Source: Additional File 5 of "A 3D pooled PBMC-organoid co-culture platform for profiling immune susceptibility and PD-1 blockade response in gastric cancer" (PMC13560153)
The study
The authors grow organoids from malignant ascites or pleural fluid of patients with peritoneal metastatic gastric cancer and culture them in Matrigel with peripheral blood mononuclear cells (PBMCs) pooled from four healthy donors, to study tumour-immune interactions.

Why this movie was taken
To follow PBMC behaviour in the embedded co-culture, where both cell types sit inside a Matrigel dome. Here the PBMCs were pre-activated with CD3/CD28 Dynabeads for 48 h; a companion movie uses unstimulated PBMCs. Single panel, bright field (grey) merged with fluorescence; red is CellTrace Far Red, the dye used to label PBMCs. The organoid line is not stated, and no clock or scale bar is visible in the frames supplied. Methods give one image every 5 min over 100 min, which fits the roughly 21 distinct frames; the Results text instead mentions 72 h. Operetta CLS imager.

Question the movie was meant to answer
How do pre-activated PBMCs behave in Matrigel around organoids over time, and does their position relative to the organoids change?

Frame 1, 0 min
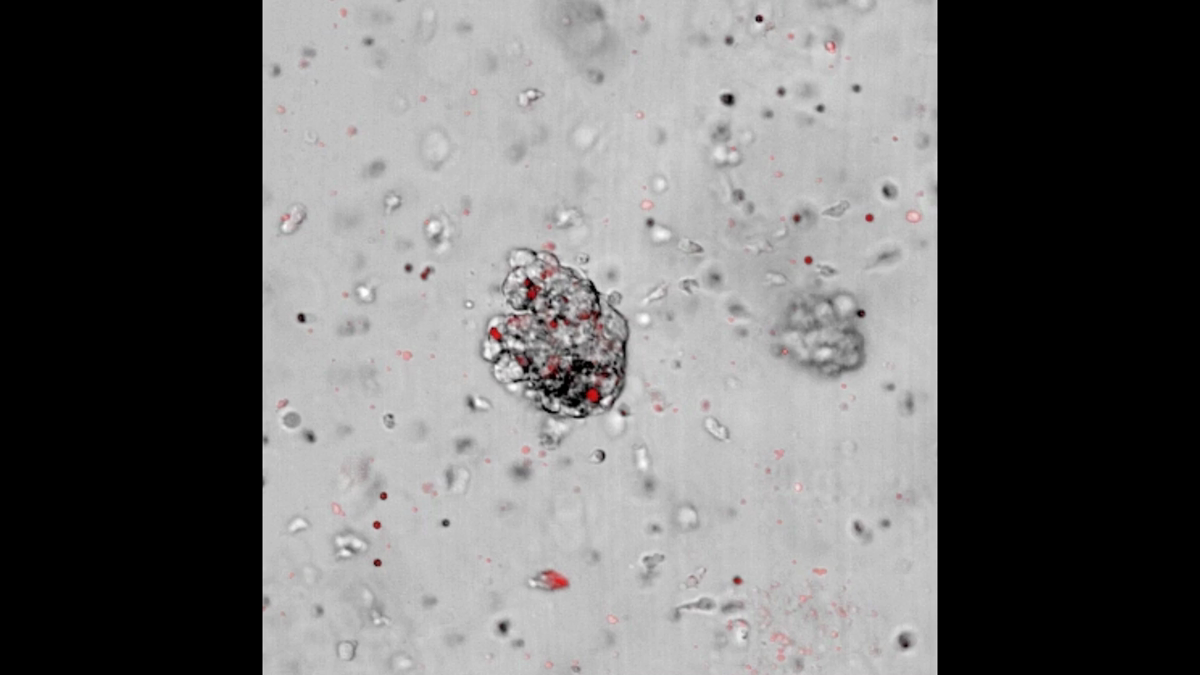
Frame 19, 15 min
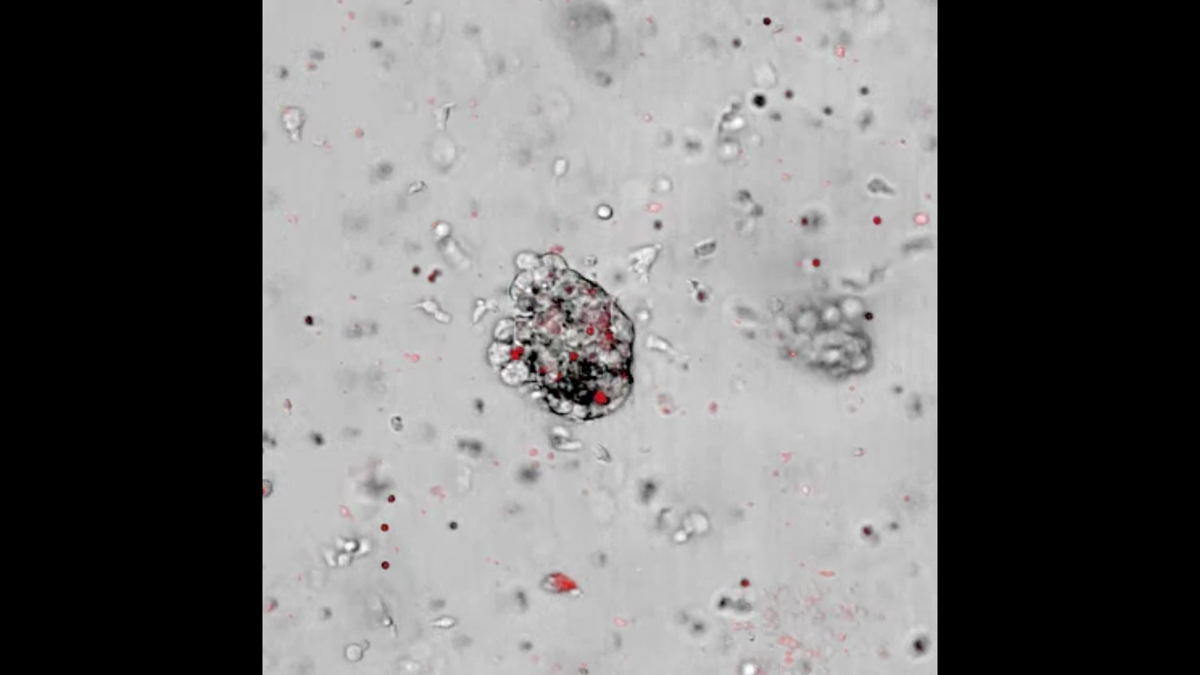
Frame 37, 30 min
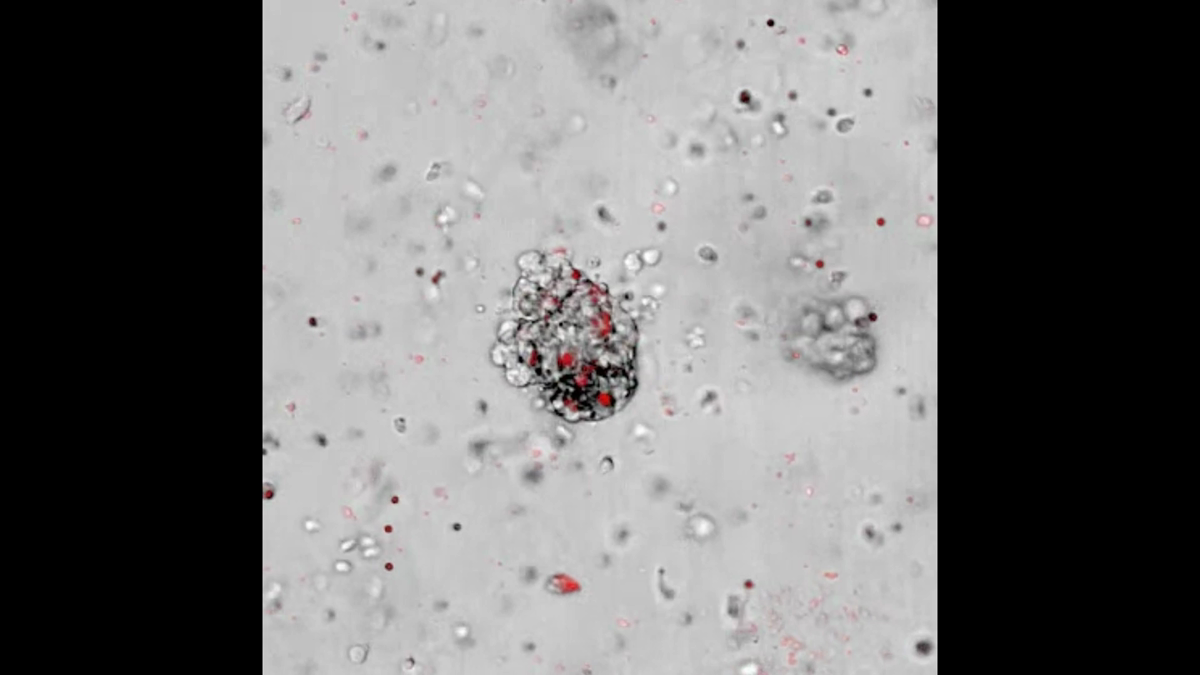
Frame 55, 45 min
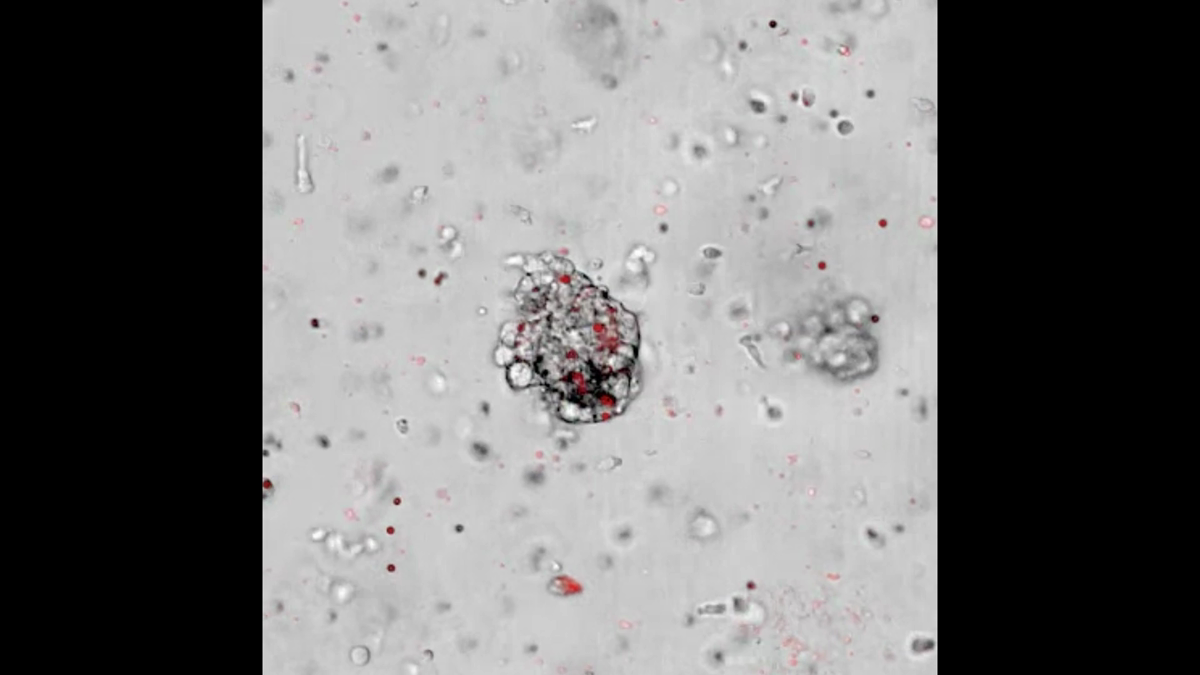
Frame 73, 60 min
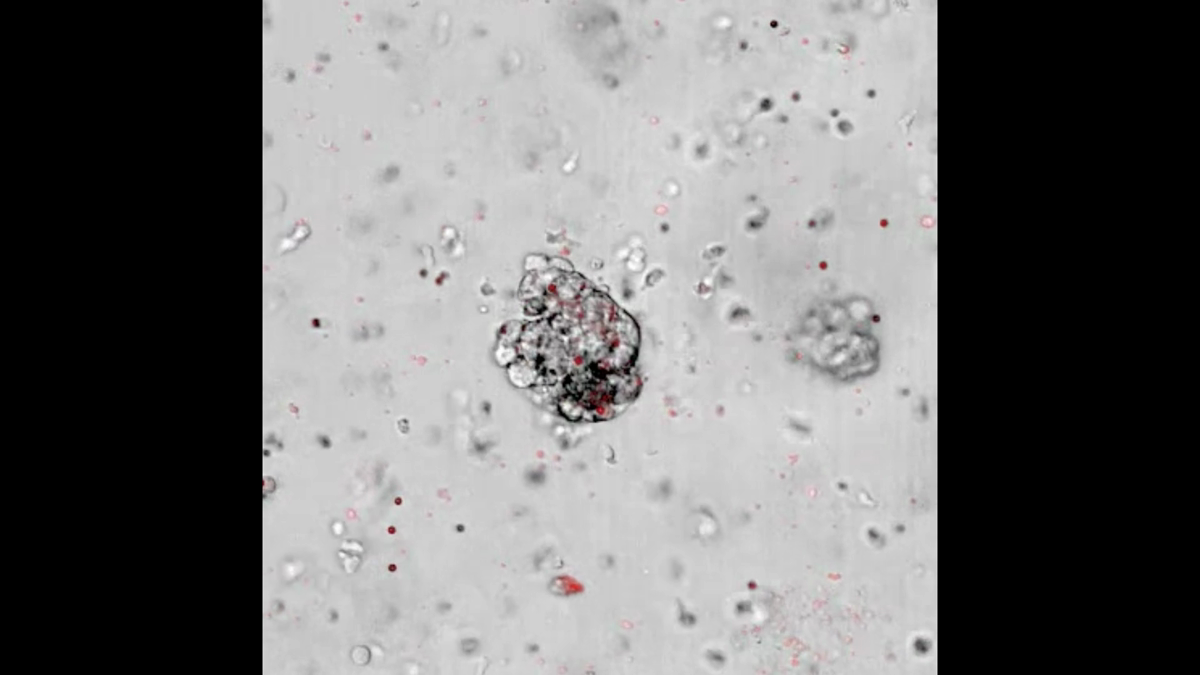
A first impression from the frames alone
One notch in the tumour rim may be a repeatedly used gate for PBMCs. Seen: a CellTrace body lies at this rim and moves inward over the first 15 to 20 min; small, apparently labelled cells lie just outside at 20 to 25 min; a labelled spot is at the outer edge at 60 min and a labelled cell joined by a strand lies outside at 65 min; ragged or pointed pale cells sit close by at about 70 and 80 min. The earlier notes treated these as separate visits. Inference: the gap between loosely packed rim cells could be an easy path in and out, or a matrix channel may end there. Several visits by chance, or one cell loitering near the notch, remain possible.

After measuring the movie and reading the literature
No proof of an immune-cell gate in tumour
Moving immune cells pass near a dent in the edge of one tumour cluster about as often as at a typical point on that edge, and none of them can be followed through the dent, although few cells are nearby and a weak preference cannot be excluded.

The tests a gate needs come first. Cells must be followed through the notch: in 20 images, five minutes apart, none can be. Traffic must exceed the rest of the rim: raw traffic does not, while traffic corrected for local cell supply is somewhat high but not decisive. Depth, junction and matrix tests, and replication, cannot be run here.

The file contains 20 distinct images padded with repeats, and drift was corrected. The reported sightings are mostly present but are of different kinds. The bright labelled cell of the first 20 minutes is already inside the lower bulge, about 27 pixels from the notch, and moves deeper and away. At 10-25 minutes cells lie outside without a visible crossing. At 40-60 minutes labelled material lies along the inner cleft and behind a pale cap cell. At 60 minutes another spot appears at the outer edge, and at 65 minutes a red-rimmed body with a strand is outside. This is one candidate exit, beside the notch. But the seam spot is still present when the edge spot appears, so it is not a tracked cell. The visitors at 70 and 80 minutes show no dye.

Compared with 64 equal-area rim positions, the notch is occupied in 9, 4 or 3 of 20 images at three thresholds, and 26, 33 and 38 positions are at least as busy. Leaving a wider gap against rim flicker gives 24, 28 and 30. Counting only new arrivals gives 7, 29 and 27, so the lowest threshold is mildly favourable. The measure does detect a busy site, the lower rim.

The strongest evidence against my reading is local supply. The gel near the notch is sparse, and dividing by local activity puts the notch in the top 9-22% of positions. A weak preference is therefore not excluded. It remains unconvincing: the site was chosen because visits were noticed there, overlapping positions are not independent, and one organoid was examined. One scatter test also gave P<0.001, but others ranged to 0.84. The same correction removes the upper-right shoulder, which I had considered as an alternative.

Only 27 of 484 moving objects carry detectable dye, so cell identity is mostly inferred. The companion movie's cells barely move. The passages read in the paper and supplement report general infiltration but no entry site; figure images could not be opened. Reused exit sites are known for neutrophils in venules, where at least three cells must cross at one place. Here, zero were followed across. I give the gate about 6%.

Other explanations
1. One exit beside the notch at about 55-65 min, around the pale cap cell (1 candidate event). For: seam spot, outer-edge spot, then tethered body outside. Against: the seam spot is still there when the edge spot appears; the 65 min body may have come from outside or passed over the lobe. About 30%; compatible with the best explanation.
2. One cell loitering outside. For: irregular pale cells in the same area at 10-15, 60-65 and 70 min. Against: red content and shape differ, with empty images between. About 15%; not excluded at 5-min sampling.
3. Repeated gate or matrix channel. For: several visits, red along the inner cleft at 40-60 min, top 9-22% after density correction. Against: 0 followed crossings, raw traffic at the rim median, no visible gel track. About 6%.
4. Projection: cells above or below the rim. Likely for some contacts; not testable without z-stacks.
5. Movie artefact: repeats and drift exist and were handled; they do not create the cells. Rejected as sole cause.

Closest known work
- Nearest: PMC6456621 (passages opened): neutrophil hotspots in inflamed venules, defined as at least three neutrophils infiltrating at one site. Same: the idea of a reused gate. Differs: vessel wall and tracked crossings; here 0 crossings were followed. Left as new: nothing demonstrated; a gate in a tumour organoid rim would be new only if shown.
- PMC3448630 (passages opened): neutrophils leave venules through low-expression regions of basement membrane at pericyte gaps, with unexplained 'hot spots'. Same idea, different barrier.
- PMC8152227 (passages opened): T cells migrating in mouse intestinal organoids; no entry-site result in the passages read.
- PMC9849137 (passages opened): engineered T cells tracked against patient organoids; contact per cell, no rim map in the passages read.
- PMC9381772 (passages opened): CellTrace Far Red T cells with cholangiocarcinoma organoids every 6 h; no entry map in the passages read.

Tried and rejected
- Automatic organoid mask captured neighbours and debris; replaced by a hand-drawn outline.
- Random-scatter null: P from <0.001 to 0.84; not trusted because parked cells and rim flicker break it. Replaced by ranking against the rim.
- Upper-right shoulder as a better gate: dropped. It is busy in raw occupancy (19, 14, 8 of 20) but ordinary per local activity (30, 28, 33 of 64 positions at least as high).
- Red outside the rim as contact measure: static debris present in 20/20 images; most motile objects lack red.
- First attempt at the density and arrival test returned no output; rerun as a check.
- Companion movie as control: cells nearly still.

